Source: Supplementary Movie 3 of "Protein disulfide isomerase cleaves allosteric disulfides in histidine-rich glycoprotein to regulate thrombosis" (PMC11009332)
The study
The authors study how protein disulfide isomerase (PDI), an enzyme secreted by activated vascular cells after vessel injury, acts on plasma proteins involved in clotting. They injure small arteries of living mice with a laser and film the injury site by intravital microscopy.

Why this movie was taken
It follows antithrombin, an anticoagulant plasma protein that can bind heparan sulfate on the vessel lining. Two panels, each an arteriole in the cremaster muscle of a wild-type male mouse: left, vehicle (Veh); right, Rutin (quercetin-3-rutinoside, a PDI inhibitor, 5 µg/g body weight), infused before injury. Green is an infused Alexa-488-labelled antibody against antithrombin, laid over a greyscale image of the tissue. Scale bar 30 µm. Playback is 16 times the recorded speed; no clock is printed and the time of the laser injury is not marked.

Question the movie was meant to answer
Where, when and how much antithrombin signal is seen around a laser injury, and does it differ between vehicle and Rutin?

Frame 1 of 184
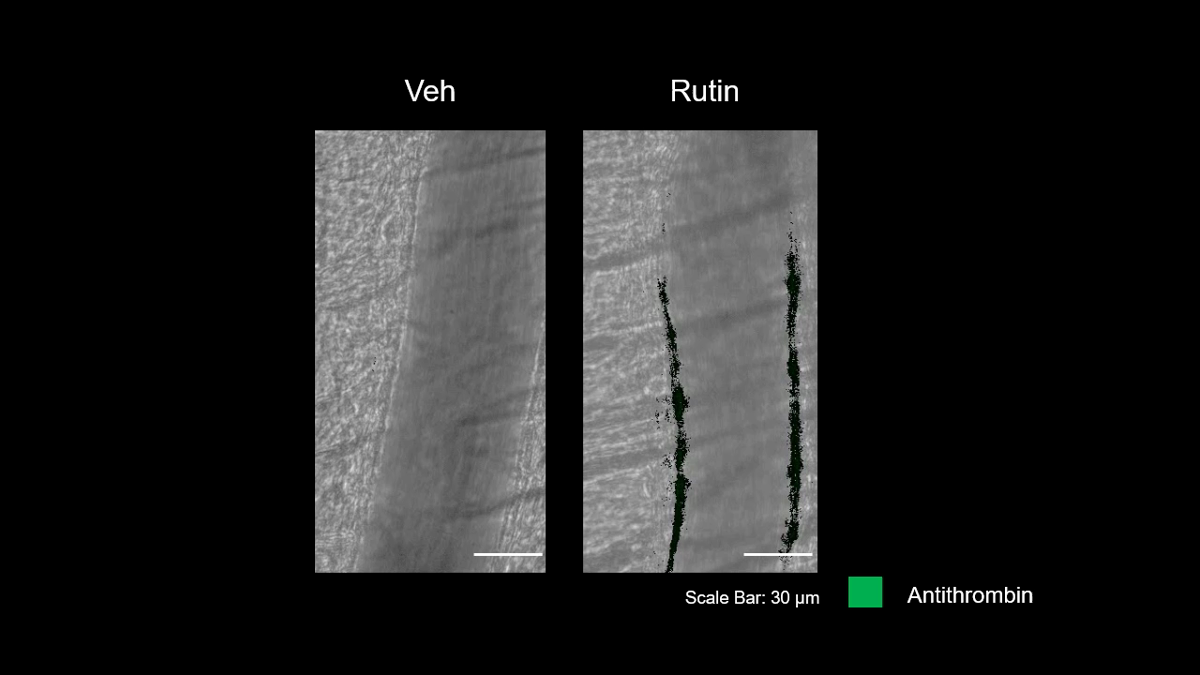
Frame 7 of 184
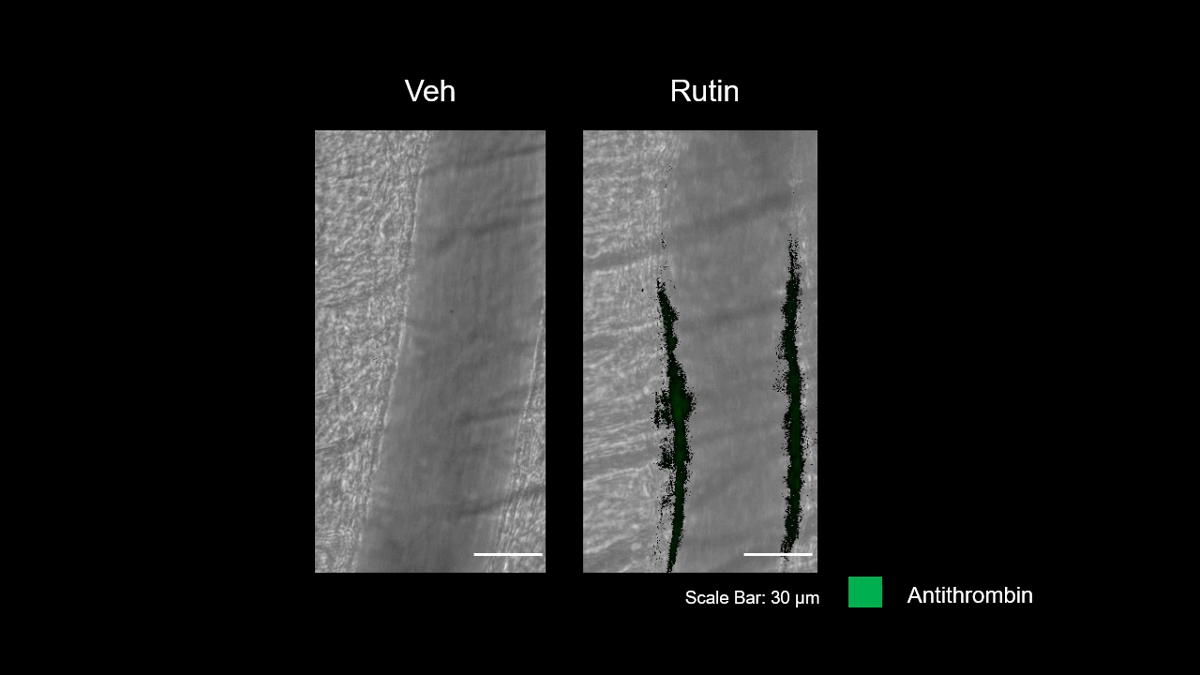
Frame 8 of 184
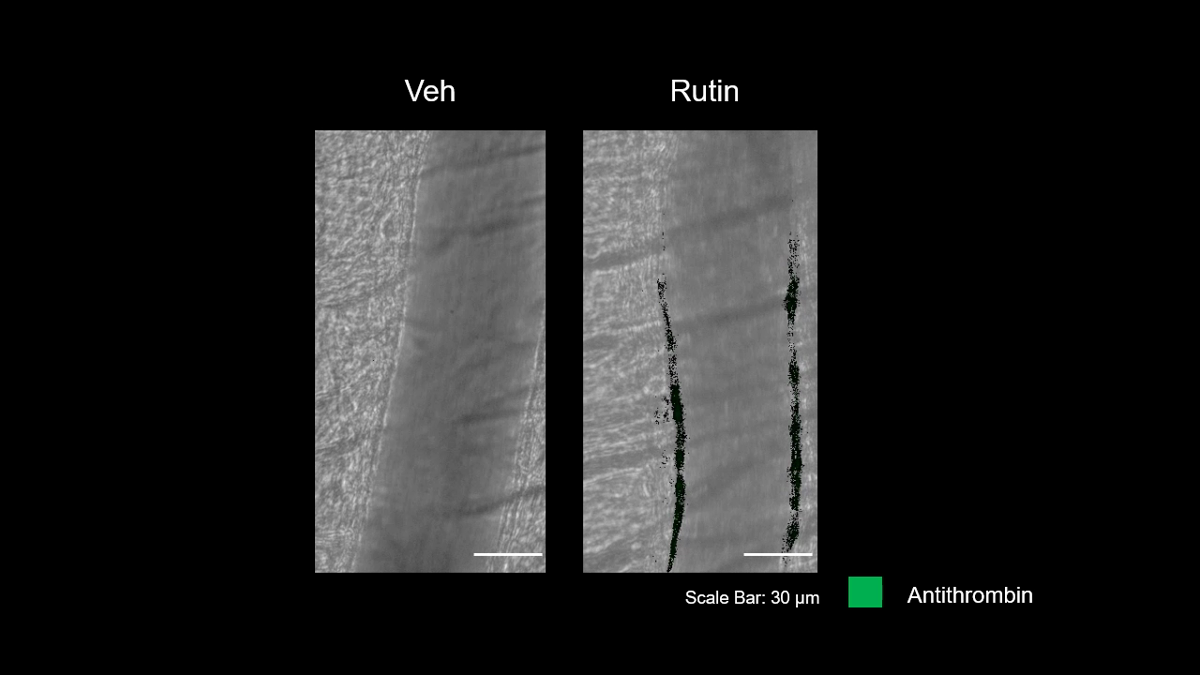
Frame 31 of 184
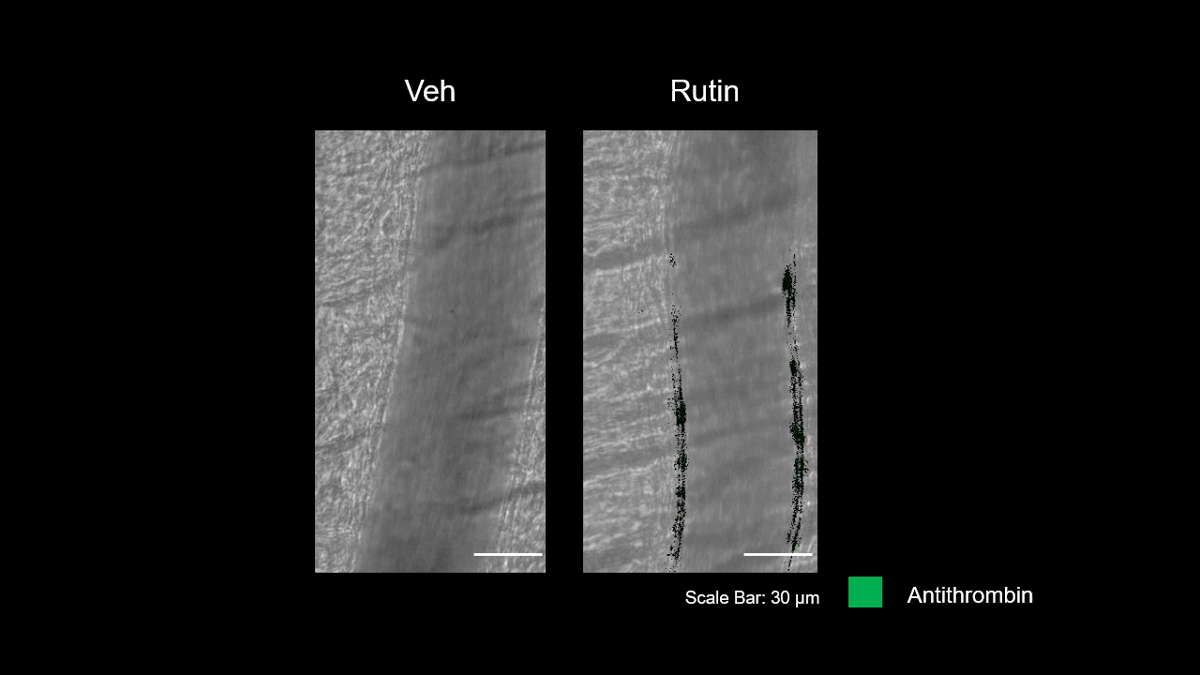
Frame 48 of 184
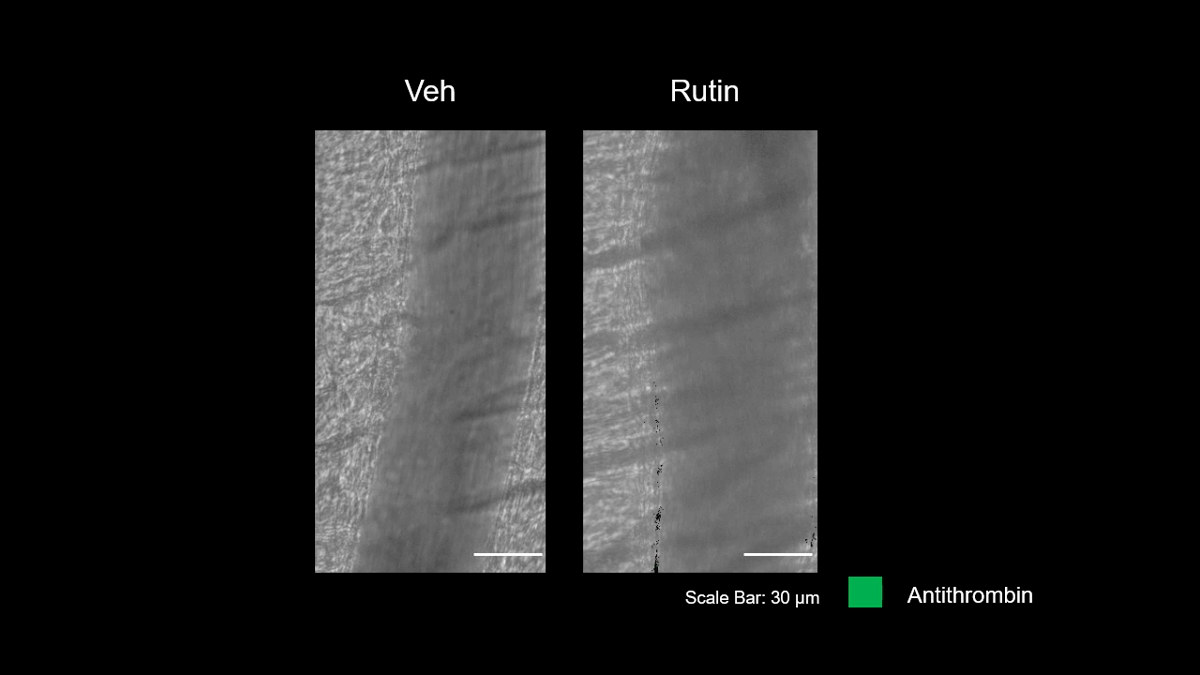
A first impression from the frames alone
Antithrombin lines both walls of the Rutin vessel before visible injury, while the vehicle wall is bare. Seen: long patchy lines on both walls from frame 1, slowly fading, with no matching lines in vehicle. Injury-released PDI from this wound cannot explain signal that precedes it. Inference: Rutin may change the resting endothelium or basal PDI activity; an earlier injury in the same animal may have left systemic activation or residual antithrombin; or antibody dose, wall autofluorescence or display threshold may differ. If biological, PDI would set the anticoagulant coat of uninjured vessels too.

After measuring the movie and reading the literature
Faint antithrombin lines precede injury; control comparison is unsafe
In the one drug-treated mouse vessel filmed, a faint green antithrombin-antibody signal outlines both walls before the laser injury, but the bare look of the one control vessel cannot be trusted as a drug effect, because what looks like the same control vessel shows much more signal in the paper's own figure.

The question is whether a PDI inhibitor leaves more antithrombin on an arteriole wall even before it is wounded. The tests that could answer it (raw intensity at one cut-off, the same vessel before and after drug, an isotype antibody, more vessels) cannot be run from these files.

What is seen is clear but small. In 1 of 1 Rutin vessels a thin broken green overlay follows both walls in frames 1-47, and in 1 of 1 vehicle vessels there is none until frame 51. The lines fall from about 2,800 to about 1,300-1,500 pixels and then hold. They sit about 13 of 255 levels above the display floor, and their summed signal is 1-2% of what the wound later gathers. Both walls flare together in frame 7. At frame 48 the vessel abruptly appears about one-third wider, the lines vanish for two frames and return at the new wall positions, so the record may be cut or refocused.

The paper's figure makes the comparison unsafe. Fig. 5h vehicle appears, by its tissue striations, injury site and satellite spot, to be the vessel of this movie. Its wound signal is much larger there, and long lines run on the opposite, unwounded wall at 10 and 30 s. The movie shows only scattered specks on that stretch of wall. I infer that the movie's vehicle panel used a higher cut-off.

Three results limit this. Before injury, vehicle wall specks in the movie are no more frequent than in tissue, 1.06 against 1.19 per frame. At 0 s in the figure the vehicle's far wall carries less signal than Rutin's. And the clear vehicle lines come after injury, when wall signal rises in Rutin too. So no vehicle frame certain to precede injury shows wall signal. The match of vessels is also by eye. I put the display explanation at about 55%.

Resting antithrombin on vessel heparan sulfate is expected: the paper draws it as step 1 of its model, and another study sees antithrombin along vessels. The Rutin 0 s panel already shows the lines, although the passages read do not discuss them. No other movie uses this antibody. The single IgG panel and the single Rutin anti-HRG panel show no wall lines, which argues mildly against autofluorescence, at unknown cut-offs.

Verdict: lines confirmed in one vessel and visible in the source figure. That Rutin causes them is untested, and the vehicle contrast may be largely display.

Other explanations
(a) Rutin truly raises resting wall antithrombin by blocking basal extracellular PDI (about 10%). For: direction agrees with Fig. 5i,j and with PDI lowering antithrombin binding on cultured endothelium; Rutin 0 s exceeds vehicle 0 s in Fig. 5h. Against: 1 vessel per group, no pre-drug frame, equal cut-offs not shown, no resting quantification.
(b) Vessel-to-vessel difference in antibody level, focus or wall binding unrelated to drug (about 15%). For: one vessel each, and the Rutin signal changes with the frame 47-48 jump. Against: no direct test.
(c) Earlier injury or residual label in the same animal (about 10%). For: many thrombi per group (39 and 38); the early halving. Against: lines are long and on both walls with no old thrombus in view; injury order not given in the passages read.
(d) Wall autofluorescence, non-specific antibody or rutin fluorescence (about 10%). For: lines follow both walls and flare together in frame 7. Against: 0 of 1 IgG and 0 of 1 Rutin anti-HRG panels show them, at unknown cut-offs; correlation in frames 10-47 is only 0.35.
Compression or registration artefact: rejected, the signal tracks the wall through drift and jump.

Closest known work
Nearest: PMC11009332 (source, opened): same recording; draws resting antithrombin on vascular heparan sulfate and shows the Rutin 0 s wall lines. What is left as new is only the untested idea that Rutin changes the resting wall.
PMC12618072 (opened, passages): antithrombin staining of blood vessels in human pancreas, citing de Agostini 1990 for mostly subendothelial location. Same: vessel lining without injury. Differs: fixed human tissue, added antithrombin, no PDI or Rutin.
PMC5321760 (opened, passages): same laser model, quercetin-3-rutinoside 5 min before injury, isotype IgG control; follows vitronectin, which the drug reduces. Differs: no antithrombin.
PMC11096647 (search result only): PDI and thrombin-antithrombin complex; not wall binding.
PMC7310051 (search result only): review listing antithrombin as a bound glycocalyx protein.
The searches found no paper testing a PDI inhibitor on antithrombin of uninjured vessel walls.

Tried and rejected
First crop missed the panels and returned zero for vehicle; redone with detected panel edges. Sub-threshold specks on the vehicle wall before injury: none beyond tissue control (1.06 v 1.19), though the same measure rises to 14.5 after injury; this went against the hidden-signal reading. Focus: a tissue sharpness index is nearly flat in frames 1-47 (4.2-4.5), so defocus does not obviously explain the early fall. Looked for the figure file to register against the movie; none listed. The Movie 1 crop in a check included non-image area, so only its green counts are used. Searches on wall autofluorescence and on Rutin with glycocalyx or antithrombin found nothing decisive.

